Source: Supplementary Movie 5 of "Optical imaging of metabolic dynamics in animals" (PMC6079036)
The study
The authors give cells and animals heavy water (D2O), whose deuterium enters newly made molecules as carbon–deuterium (C–D) bonds, and image these bonds by stimulated Raman scattering (SRS) microscopy. Ordinary C–H bonds are imaged to show pre-existing material.

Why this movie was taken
It is one of three recordings testing SRS imaging in a live Caenorhabditis elegans larva (fourth stage) grown for 4 h on plates containing 20% D2O. This one is tuned to 2845 cm-1, the C–H lipid channel, which reports pre-existing lipids; the companion movies show the C–D lipid channel (2135 cm-1) and an off-resonance control. The signal is label-free and shown in yellow; brighter means more signal. For live imaging, worms were mounted on an agarose pad in buffer with polystyrene beads to reduce mobility. Single panel, 15 frames, 512 by 512 pixels. No structures are labelled; no clock or scale bar is visible in the frames supplied, and the frame interval is not stated.

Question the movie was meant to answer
Where in the larva's body is C–H lipid signal found, and what, if anything, changes between frames during live imaging?

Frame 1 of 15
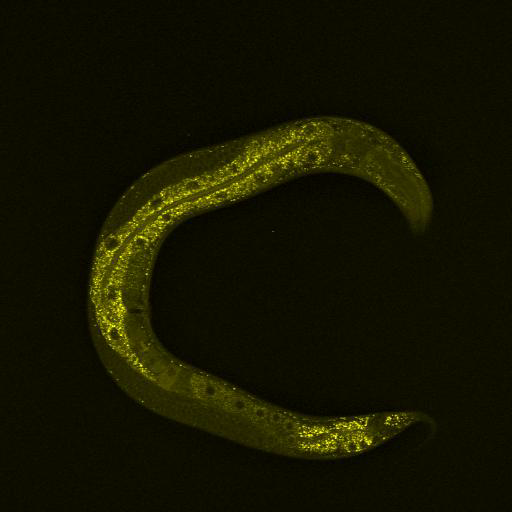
The intestine is this larva's main fat depot: a tube of about twenty large cells that absorbs digested bacteria, builds triglyceride, stores it in lipid droplets and releases it for growth. Here its cells are packed with C–H-rich puncta, most likely lipid droplets with some contribution from other lipid-rich organelles. They flank a thin, lipid-poor lumen, and dark round gaps among them are probably intestinal nuclei. Sparser puncta along the body wall fit the smaller fat store of the hypodermis.

The head, with its muscular pharynx, is mostly diffuse, while intestine near the tapering tail is densely loaded. Between these stretches the gut probably leaves the optical section, so the gap need not mean fat loss. The dim tissue along the outer, dorsal side is probably the gonad arms, and the dark slit on the inner side fits the developing vulva of an L4 hermaphrodite. The row of dark nuclei behind midbody may belong to germ cells or early oocytes.

After 4 h on D2O, newly made lipid can carry C–D bonds, which the companion channel reads; this one maps the established pool. The larva is well stocked with fat, and the series will test whether this distribution stays stable while it is alive and imaged.

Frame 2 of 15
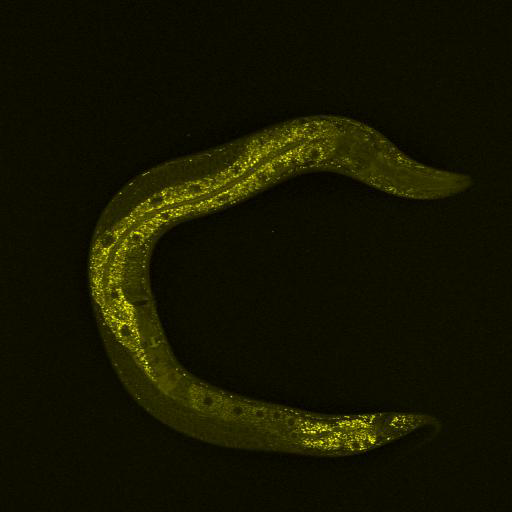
The larva is awake and moving: its head has swung from a ventral curl to a dorsal bend, taking the vulval side as ventral. *C. elegans* lies on its side and bends dorsoventrally. Dorsal head muscles have probably shortened while ventral ones relaxed, a pattern that in other work comes from cholinergic excitation paired with GABAergic inhibition of the opposite side. A ventral bend now lies farther back, over the pharynx–intestine junction, with a shallow dorsal hollow behind it, so the old head curl may have been passed tailward. The vulva moves headward by only about 1% of body length, so the animal has hardly travelled; the mounting probably restrains the trunk more than the head.

The fat moves with its tissue. Intestinal puncta stay packed around the same nuclei and lumen, with no clear loss or gain, so this is deformation rather than lipid mobilization. The small lipid-bright structure behind the vulva has a crisper outline but the same peak signal, so it has not gained lipid. The row of nuclei behind midbody keeps its order and still enlarges toward the vulva, which favours developing oocytes and a late L4 stage.

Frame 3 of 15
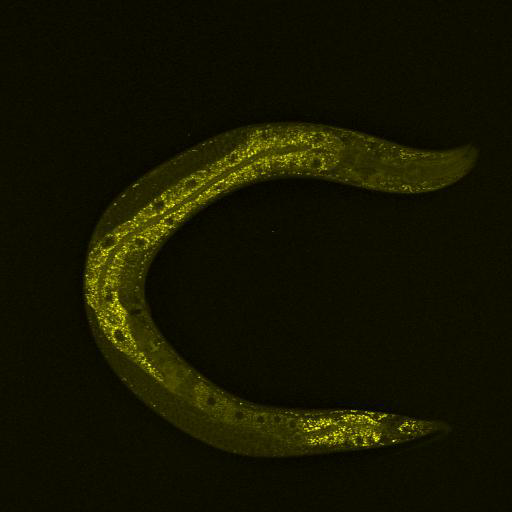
The larva's body is passing through another stage of its bending cycle. The ventral bend near the pharynx–intestine junction has broadened and now lies farther back over the anterior intestine, erasing the shallow dorsal hollow behind it, while the nose lifts dorsally. The ventral bend ahead of the vulva has also moved back toward it. This fits bends travelling tailward, as in forward crawling, although relaxation or elastic recoil could look the same across one interval. In other work, such waves arise when body-wall muscle is driven by motor neurons that sense the bend in front. The tail tip has also straightened, so it is not rigidly held. The trunk gains no ground: the vulva and germline row slip slightly tailward, the vulva by about 1% of body length.

Intestinal cells bend with the body: the lumen stays continuous, and their puncta remain crowded around the same nuclei, with no clear sign of lipid being mobilized. The bright structure behind the vulva is still present at nearly the same signal, so its lipid shows no clear change either.

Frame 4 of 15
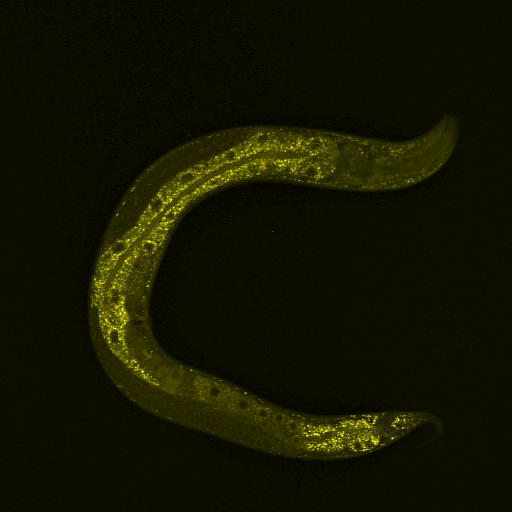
The larva is sending body bends toward its tail but making no headway. Behind the deepening dorsal bend of the head, ventral curvature has gathered over the anterior intestine. The body ahead of the vulva has flattened, and the older ventral bend now peaks just behind it. The next bend has also shifted back into the posterior intestine, and the tail tip hooks dorsally. Several bends moving the same way favour a forward-crawling wave over the simple recoil considered earlier. Yet the body slips backward: the vulva moves tailward by about 1% of body length, for a second interval running, and the pharynx–intestine junction also edges back. The muscles probably contract in sequence against a mount that gives little grip.

The intestine takes up this strain passively. Its cells shear and bend around a lumen that stays continuous, while their C–H-rich puncta remain around the same nuclei. The germline nuclei shift ventrally as a row. Lipid content shows no clear change, so the signal is being carried by moving tissue rather than redistributed between tissues.

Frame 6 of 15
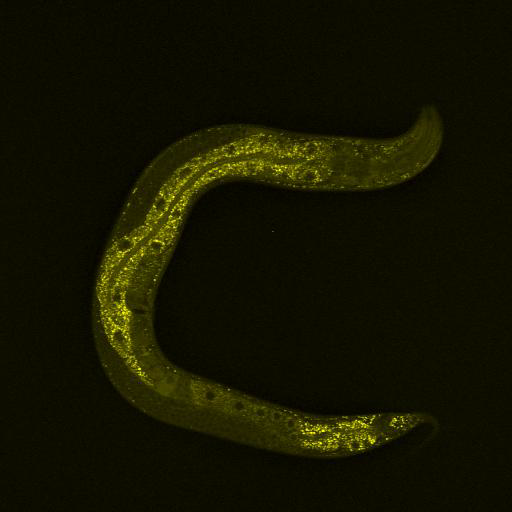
The larva's wave is gaining amplitude more than it is carrying the animal forward. The head first relaxes a little, then curls farther dorsally than before, while the ventral bend over the anterior intestine tightens and the body between that bend and the vulva straightens. Adjacent segments bending in opposite senses fit alternating dorsal and ventral muscle contraction better than passive recoil. Most of this comes late in the interval, so the movement is uneven.

The vulva and the germline nuclei behind it now shift headward, the vulva by about 1% of body length, but the pharynx–intestine junction moves slightly back. The sharpening bend is therefore probably drawing both ends in, with little net crawling.

The intestine bends with the wall: its lumen curves more tightly but stays continuous, and the puncta keep their places around the same nuclei. The foremost intestinal cells, next to the pharynx, stay as densely filled as before, and fat elsewhere is unchanged, so there is no sign of lipid mobilization.

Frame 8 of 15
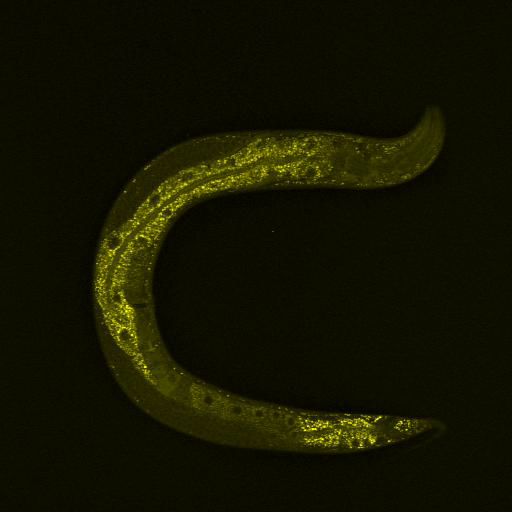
The larva's ventral bend is moving back from the anterior intestine toward the vulva and spreading out. The region ahead of the vulva, nearly straight before, now curves ventrally, and two separate ventral bends join into one long arc. Most of this happens late in the interval. The dorsal head curl barely changes while the trunk reshapes, so the head is probably holding its posture as the bend passes on to more posterior muscles. That favours a tailward wave, although partial relaxation of the tight bend would also broaden it. The tail tip loses its dorsal hook, and the vulva shifts only slightly headward, so headway remains small.

The intestine's lumen opens into a smoother curve, and its puncta stay around the same nuclei. A lipid-bright band capping the ventral nucleus ahead of the vulva keeps its signal within a few percent, although the nucleus itself looks less distinct. The lipid store is therefore carried and reshaped with the gut wall, with no clear sign of use.

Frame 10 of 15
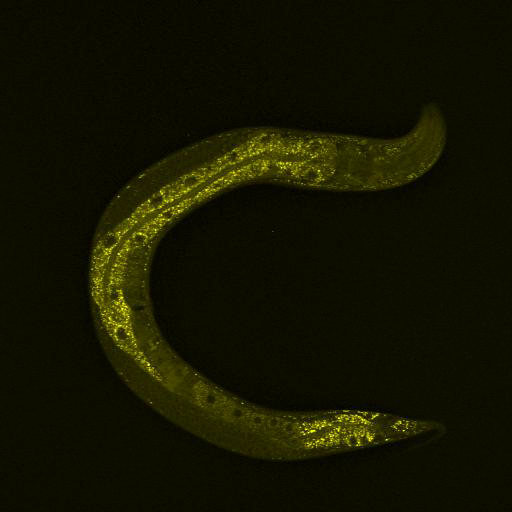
The larva's body wave keeps travelling tailward. The ventral bend ahead of the vulva moves back to lie over it, while the one behind the vulva shifts along the germline row toward the posterior intestine, where the body arches more dorsally. A fresh ventral bend appears over the anterior intestine late in the interval, behind a dorsally curled head that hardly changes. Repeated bends shifting the same way make a propagated motor pattern more likely than recoil. The trunk's ventral bends lie only about a quarter of a body length apart, which is unusually close; in other work *C. elegans* shortens its wavelength as mechanical resistance rises [PMC4277086], so the mount may be doing this here. The vulva moves headward and then slips back, leaving almost no net progress.

The intestinal lumen straightens between bends, and puncta stay around the same nuclei. The lipid-bright band ahead of the vulva and the filling of the foremost gut cells both stay steady within a few percent, so bending has not visibly drawn on the fat.

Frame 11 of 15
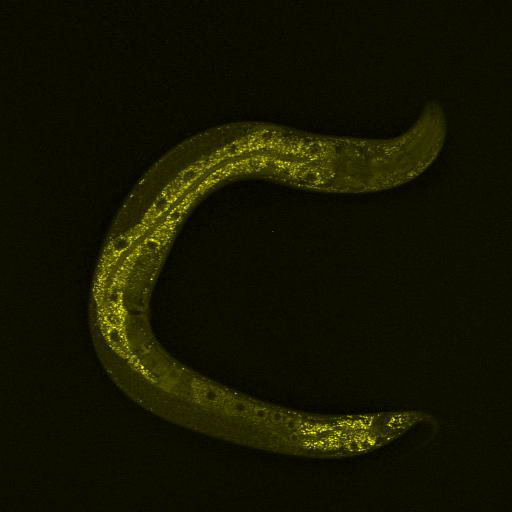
The larva sends another wave down its body. The ventral bend that appeared over the anterior intestine has deepened, the body ahead of the vulva has straightened, and the older ventral bend now peaks just behind the vulva. Farther back, ventral curvature shifts from the germline row into the posterior intestine, and the tail tip hooks dorsally again. Much the same trunk posture appeared seven frames earlier, which suggests a rhythmic motor program, probably alternating dorsal and ventral muscle activity passed from segment to segment. The head and pharynx–intestine junction barely move, and the vulva slips slightly tailward, so the waves still give little thrust.

The intestine is carried sideways where the trunk straightens: the paired nuclei ahead of the vulva move ventrally together, along with their surrounding puncta and lumen. That coherence points to tissue movement rather than droplets redistributing. The posterior intestine bends too, yet its C–H signal stays the same, so there is no sign of fat gain there.

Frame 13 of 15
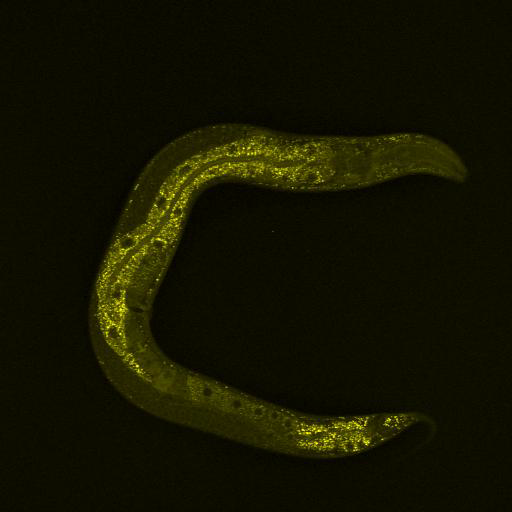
The larva flips its head from a dorsal curl to a ventral bend, mostly late in the interval, so ventral head muscles have probably shortened while dorsal ones relaxed, the reverse of the swing in the second frame. Meanwhile the ventral bend over the anterior intestine tightens, while the body ahead of the vulva becomes nearly straight. The head had looked dorsal in every frame while that bend formed behind it. Either head swings fell between frames, or the trunk started the bend itself; in other work, *C. elegans* trunk circuits can oscillate without following the head [PMC5780042]. The vulva, germline nuclei and posterior intestine edge slightly headward while the pharynx–intestine junction hardly moves, so the bend is probably drawing the rear in, with little real crawling.

The intestinal lumen curves with the bend and puncta stay around the same nuclei. The foremost gut cells and the dim dorsal tissue beside the gut, probably gonad arm, keep nearly the same signal and extent, so the head swing leaves the fat store visibly unchanged.

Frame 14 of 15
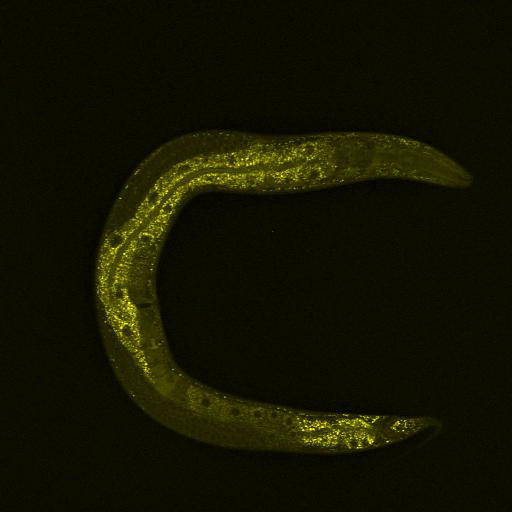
The larva is passing its new ventral head bend back into the pharyngeal region, while every bend behind it also shifts tailward. The dorsal bend behind the pharynx reaches farther over the intestine, and the ventral bend behind that broadens into the region ahead of the vulva, which had been nearly straight. The older ventral bend moves from beside the vulva to the front of the germline row, flattening the posterior trunk. This ordered shift fits alternating muscle contraction relayed backward. It gives a visible case of a bend starting in the head, although it cannot settle how the earlier one began. The pharynx–intestine junction and germline row make almost no headway, so thrust remains poor.

The gut nuclei ahead of the vulva swing dorsally while those behind it swing ventrally, each with its surrounding puncta and the lipid-bright band still in place. Local bending carries the fat in opposite directions, with no clear sign of lipid gain, loss or transfer.

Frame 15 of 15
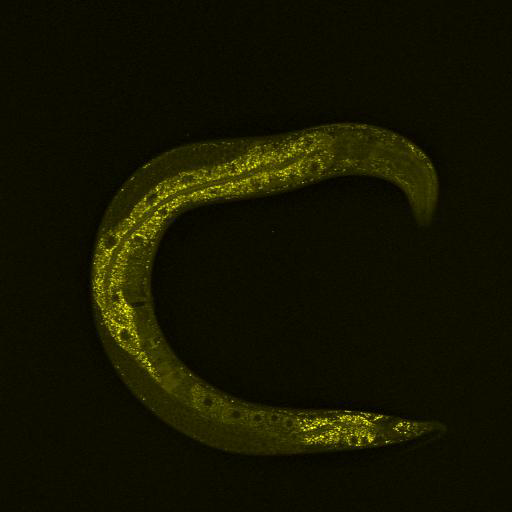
The larva deepens the ventral bend that began in its head into a full curl over the pharynx, probably as ventral head muscles keep shortening while dorsal ones relax. Behind the pharynx the anterior intestine loses most of its dorsal arch and is nearly straight. The sharp ventral bend ahead of the vulva opens and spreads into the vulval region, merging with the bend behind it into one long arc, and the tail tip loses its dorsal hook. This fits bends passing tailward, although relaxation could also smooth the arc. The pharynx–intestine junction and germline nuclei hardly advance, and the head has come back to a ventral curl like that of the first frame.

The gut lumen unbends smoothly, and puncta still crowd the same nuclei, with the lipid-bright band ahead of the vulva retained. Established C–H lipid thus remains concentrated in the intestine and sparser in the body wall; what clearly changes is posture. Slow turnover could still go unseen, since this channel reports mainly the total pool.

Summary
The intestine of this larva is both gut and main fat depot: it absorbs food and stores lipid, which body-wall muscle carries along as it bends the animal. Times are frame numbers, because the interval is unknown. In frame 1, C–H-rich puncta, probably mostly lipid droplets, pack the intestinal cells around a thin lumen and dark nuclei.

The head swings from ventral to dorsal by frame 2, and trunk bends shift tailward in most intervals through frame 11. Similar trunk postures recur every six to seven frames, as in frames 4 and 11, which suggests a rhythm. The head flips ventrally by frame 13, and that bend reaches the pharyngeal region by frame 14 and deepens by frame 15. This fits muscles contracting in sequence. The vulva rocks back and forth over about 2–3% of body length but ends within 1% of where it began, probably because the mount gives little grip. Through all this, puncta stay around the same nuclei and the lumen remains continuous.

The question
C–H lipid signal is strongest in the intestine, especially ahead of the vulva and near the tail. It is sparser along the body wall, and diffuse in the pharynx and probable gonad. Frames 1, 4, 8, 13 and 15 show this distribution persisting while posture changes. The average worm signal falls by about 5%, mostly in the first few frames; gut, germline and head all dim, and the background dims slightly too, so imaging drift is likelier than fat use. The movie answers location and short-term change clearly at tissue level, but lipid turnover only partly. No lipid gain, loss or transfer is evident, although bending could hide small changes. One optical section cannot measure total fat, and this channel cannot show new lipid synthesis. The companion movies, apparently of the same animal, do: the C–D channel lights the intestine strongly, and the off-resonance control is much dimmer. Tissue identities rest on anatomy, not markers.

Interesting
First, a ventral trunk bend grows behind a dorsally curled head (frames 10–11), which might mean the trunk oscillates independently, as it can in other work [PMC5780042]. Confidence is low, because head swings between frames could be missed; faster imaging with muscle calcium reporters, while silencing head motor neurons, would test it.

Second, puncta in the tail tip, behind the end of the gut, are bright here (frames 1 and 4) but weak in the C–D movie, where the posterior intestine stays bright. They may be hypodermal fat stored before the D2O and renewed more slowly than gut fat. I am fairly sure of the contrast, but not of the cell type or cause; hypodermal markers with a C–D time course in several worms would test this.

Third, nuclei in the row behind the vulva enlarge toward it, and the granular cell around the largest has nearly three times the background-subtracted C–H signal of the dim gonad beside it (frames 1 and 13). That cell is about twice as bright as the same gonad tissue in the C–D movie, but only 1.2–1.4 times off resonance, so it probably holds newly made lipid. In other work the most proximal oocytes take up yolk made by the intestine [PMC6736625]. Confidence is moderate for oocytes and for new lipid, but low for yolk as its source; labelled yolk protein with C–D imaging through the molt to adulthood would test it.

